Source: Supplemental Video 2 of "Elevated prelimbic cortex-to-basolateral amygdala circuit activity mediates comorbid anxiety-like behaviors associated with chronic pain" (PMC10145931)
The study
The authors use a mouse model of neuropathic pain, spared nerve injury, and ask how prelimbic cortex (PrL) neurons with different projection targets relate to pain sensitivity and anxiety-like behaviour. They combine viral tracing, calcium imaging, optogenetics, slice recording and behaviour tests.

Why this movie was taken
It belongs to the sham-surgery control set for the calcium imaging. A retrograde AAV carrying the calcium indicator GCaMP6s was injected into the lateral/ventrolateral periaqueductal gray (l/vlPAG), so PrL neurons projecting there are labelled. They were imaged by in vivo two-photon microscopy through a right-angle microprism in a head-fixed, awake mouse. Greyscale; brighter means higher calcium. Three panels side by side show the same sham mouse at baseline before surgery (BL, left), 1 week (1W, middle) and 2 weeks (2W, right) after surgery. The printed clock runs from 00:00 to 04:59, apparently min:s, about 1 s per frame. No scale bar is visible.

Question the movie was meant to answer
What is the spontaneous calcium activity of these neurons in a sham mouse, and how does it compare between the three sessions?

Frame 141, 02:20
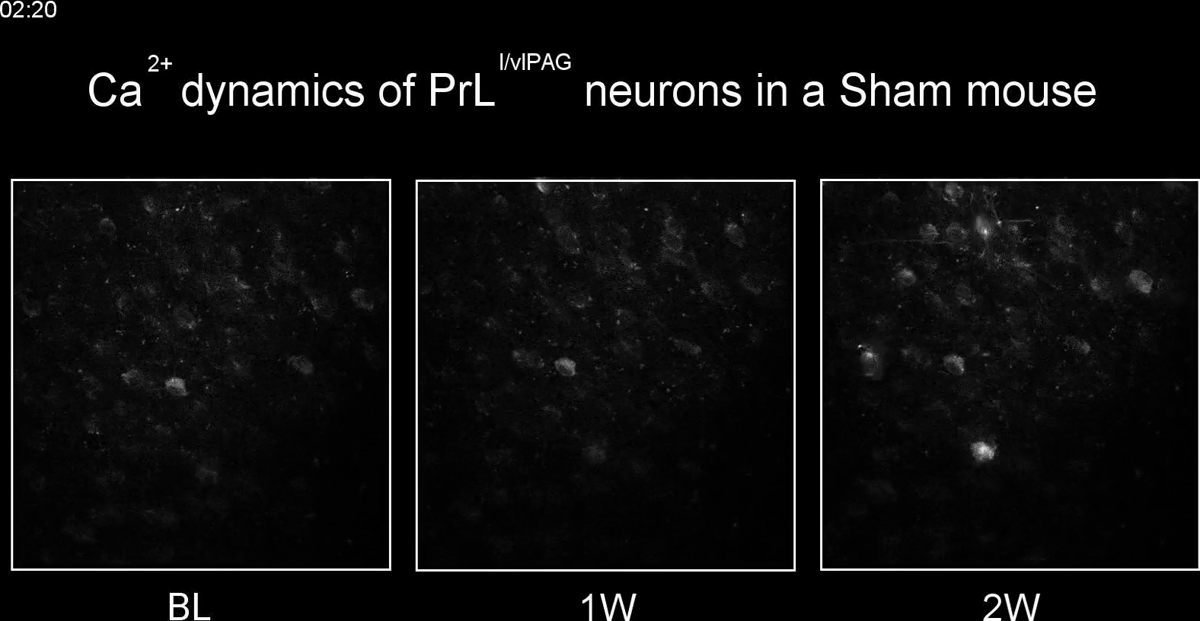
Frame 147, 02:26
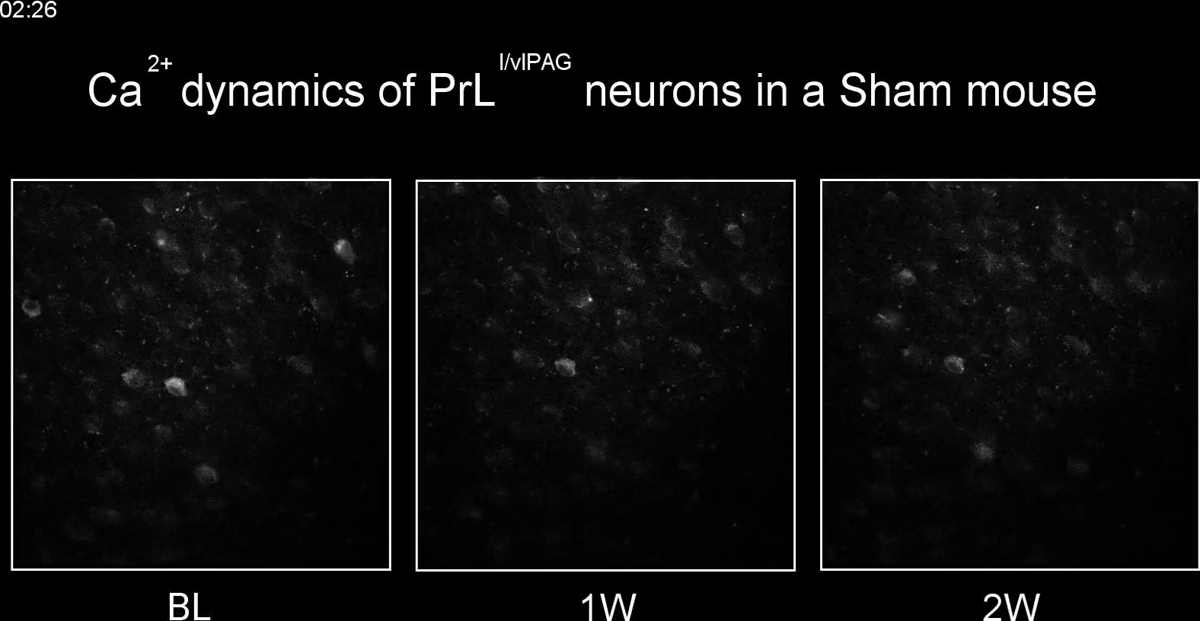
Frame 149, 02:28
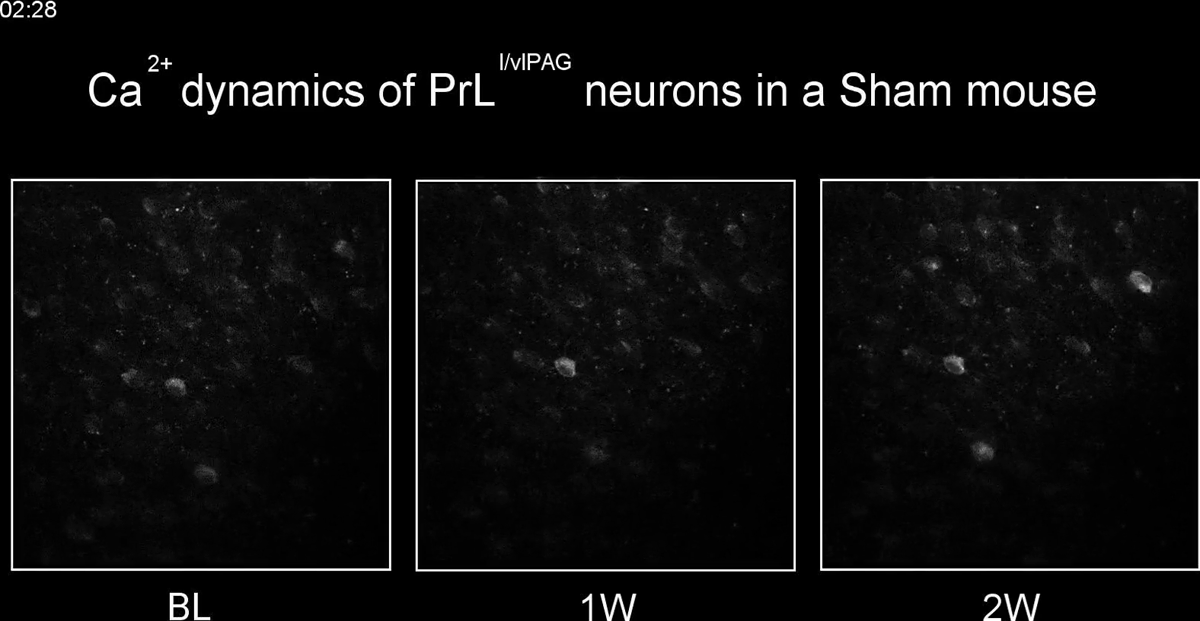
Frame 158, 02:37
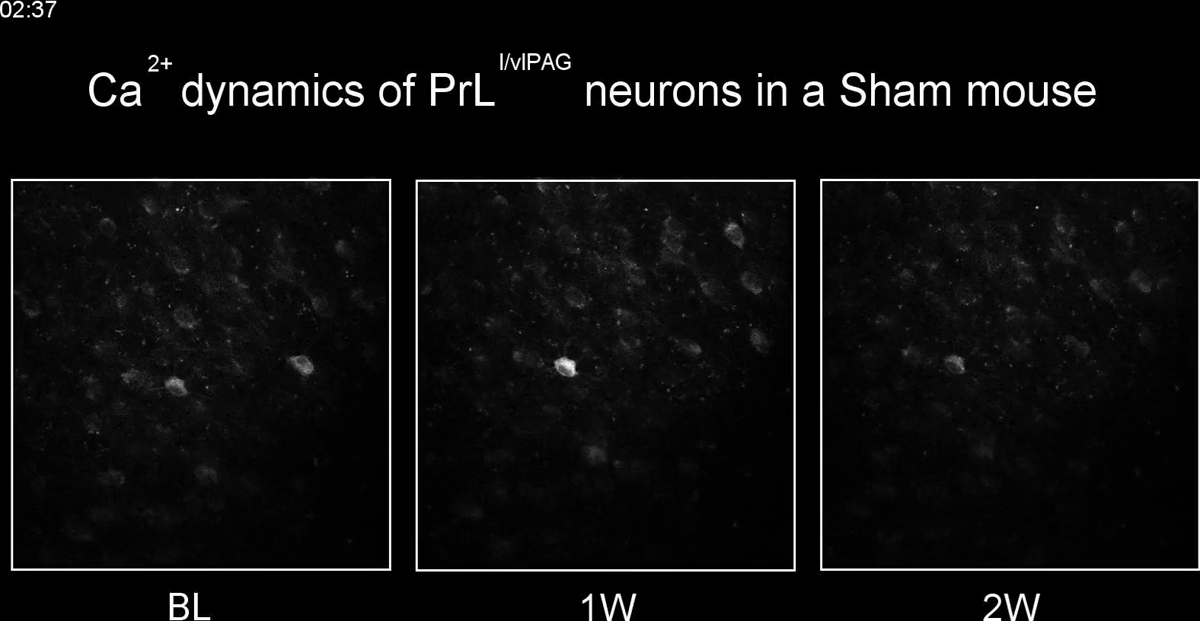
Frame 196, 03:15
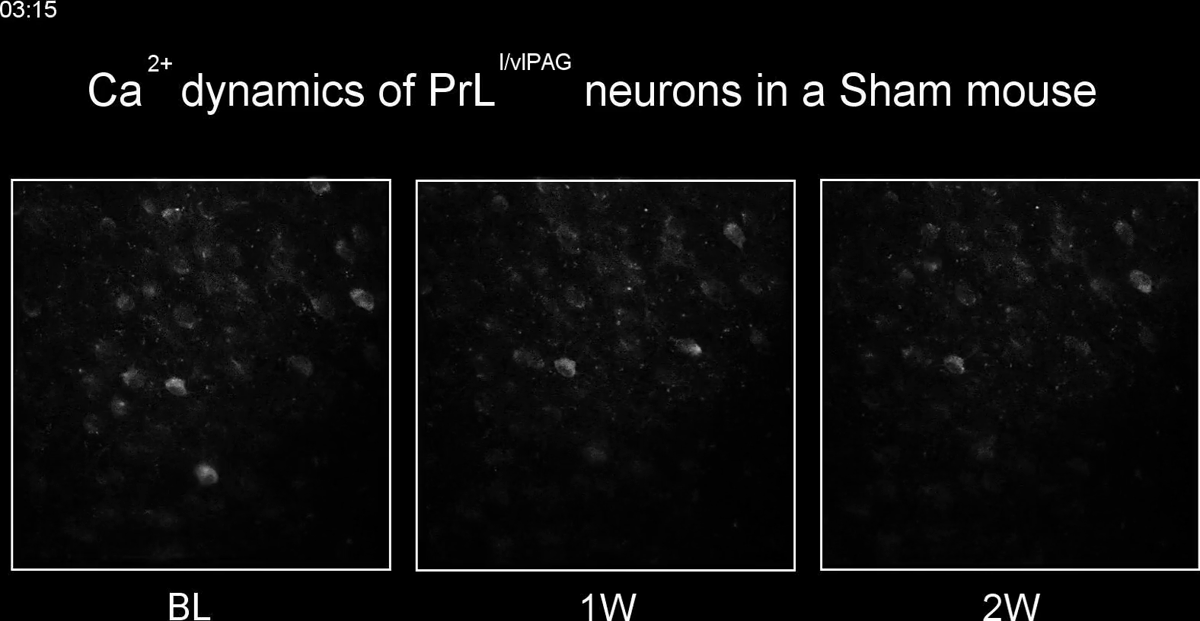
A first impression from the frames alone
The same structure flares late after both broad 2W co-activations, as if a follower in a repeated order. Seen: a short sharp line on a diffuse halo lights at 02:25, fades at 02:26, and lights again at 04:12 at the same place in the close-up. The broad 2W recruitments start at about 02:17 and 04:06, so the structure fires about 8 s and 6 s after onset, when the early members (deeper neuron, lower peripheral soma) are declining. The notes treat the two flares separately. Inference: broad recruitment may have an ordered early and late phase, with different cells serving the decay. The sharp line over a blur looks like an in-focus dendrite near an out-of-focus soma. Alternative: a movement during each broad event shifts the focal plane and brings this process into view. Two episodes cannot exclude chance.

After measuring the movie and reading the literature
Brief neuron flares are not tied follower events
A small nerve-cell process lights up a few seconds into two bursts of group activity, but it also lights up once on its own between them and several times alone in earlier recordings of the same mouse, so two late flares do not show that it is a follower.

What cannot be tested comes first: there is no behaviour record, structural channel or raw stack, and only two broad events exist in the 2W panel. Cause and mechanism are therefore inferred throughout.

The imaged cells are prelimbic neurons projecting to the periaqueductal gray in one sham mouse, one image per second. At two weeks, large recruitments begin near frames 138 and 247, engaging 33 and 32 of 56 regions within 12 s, against a shuffled 95th percentile of 15. The first reader saw a line with a halo flare late in both and suggested a follower.

Both flares are there, at frames 146 and 253, at the same place with similar shape (r=0.82), decaying over two to three frames.

The follower reading fails on counts. The same structure flares a third time at frame 166, as strongly, with only 3 regions recruited in the previous 12 s (25 and 26 before the cited flares). At baseline it flares at 33, 99, 127 and 234, and at one week faintly at 69 and 78, none late in a broad event. That is 2 of 9 flares in all. Shifting each region's onsets at random gives one or more "late in both" regions in 40% of trials, and one was seen; timing shuffled within the events predicts 4.5. Followers are thus not enriched. The simplest account is a sparsely active neuron, probably with an in-focus process over an out-of-focus soma (inference). The uncorrected chance of two late hits is small (0.003-0.017), and 2 of 3 flares at 2W do fall in the wakes, so a modest rise in firing chance after broad events is not excluded.

Focus explains little. Puncta are stable at 146 and 166 but fall to 0.495 at 250 and are still 0.78 at 253; the second cited flare is compromised, the others are not.

One thing survives narrowly: the order in which 20 co-recruited regions join is similar in the two 2W events (rho 0.74; p=0.0004 with activity strata). It depends mainly on lag-zero leaders (0.40, p=0.16 without them) and not on this structure. No pair of broad events elsewhere showed it, and both events contain motion-distorted frames.

The paper's text, Figure 1, Supplemental Figure 2 and methods give only per-soma integrated activity and peak. Persistent spontaneous ensembles and sequences are already known in visual cortex (PMC8376248). Nothing new is left for the follower claim.

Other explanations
1. Reliable late follower in an ordered sequence (about 7%). For: lags 8 and 6 s in 2 of 2 events at 2W. Population latency order repeats across those two events (n=20 ROIs, Spearman 0.74; 0.62-0.74 over five settings); shuffling times within each window, p<0.0002, and permuting lags within activity strata, p=0.0004. Against: frame 166 and all 6 BL/1W flares; the order hardly changes without this structure (0.69 to 0.67); without lag-zero leaders rho 0.40, n=14, p=0.16; a whole-recording shift null could not test rho (only 3 of 2000 shuffles usable).
2. Raised excitability or shared arousal/movement drive after a broad event, no fixed order (about 10%). For: 2 of 3 2W flares; motion-distorted frames 141 and 250 within both events. Against: 0 of 6 at BL/1W. Decisive test (behaviour record) cannot be run.
3. Focal shift bringing the process into view (about 3% as the whole cause). For: puncta at 0.78 at 253, and that flare is thicker and displaced about 3 px. Against: puncta stable at 146 and 166, and 0.92-1.02 at the BL flares; multi-frame decay; the structure dims at 250, the worst-focus frame.

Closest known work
Nearest, PMC8376248 (opened, passages): spontaneous ensembles in awake mouse visual cortex persist over weeks, sequences (about 1-s windows) persist across days, and single-cell activity correlates with locomotion. Same: recurring groups/order in spontaneous two-photon imaging. Differs: visual layer 2/3, many events. What is left as new: nothing for the follower; only an unreplicated leader-then-rest order over two events in one mouse.
PMC13540613 (opened, passages): reproducible mPFC sequences, task-locked.
PMC7318612 (opened, passages): axial shifts of several microns change brightness of small structures during behaviour.
PMC5643091 (opened, passages): prelimbic two-photon imaging; no spontaneous ordering in the passages read.
PMC7325111 (not opened; search result only): slice study of PL-PAG neurons after nerve injury.

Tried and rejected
Noise (z 21-34). Rigid drift (residuals about 0.1 px, but the movie is probably already motion-corrected). Whole-cause focus artefact. Shared membership: 33 and 32 of 56 ROIs, 20 in both; independence predicts 18.9. Generality of order: other pairs with at least 8 shared ROIs gave rho -0.50 to 0.33, all p>0.2, except 2W event 1 against the opening frames (n=8, rho 0.89, p=0.003), whose 10 ROIs are below the shuffle threshold of 15, so not a qualifying broad event. Some of the other pairs also include sub-threshold events. Caveat: early 2W frames look smoothed by compression, so weak flares there could be lost; the strong BL flare at 33 was detected.

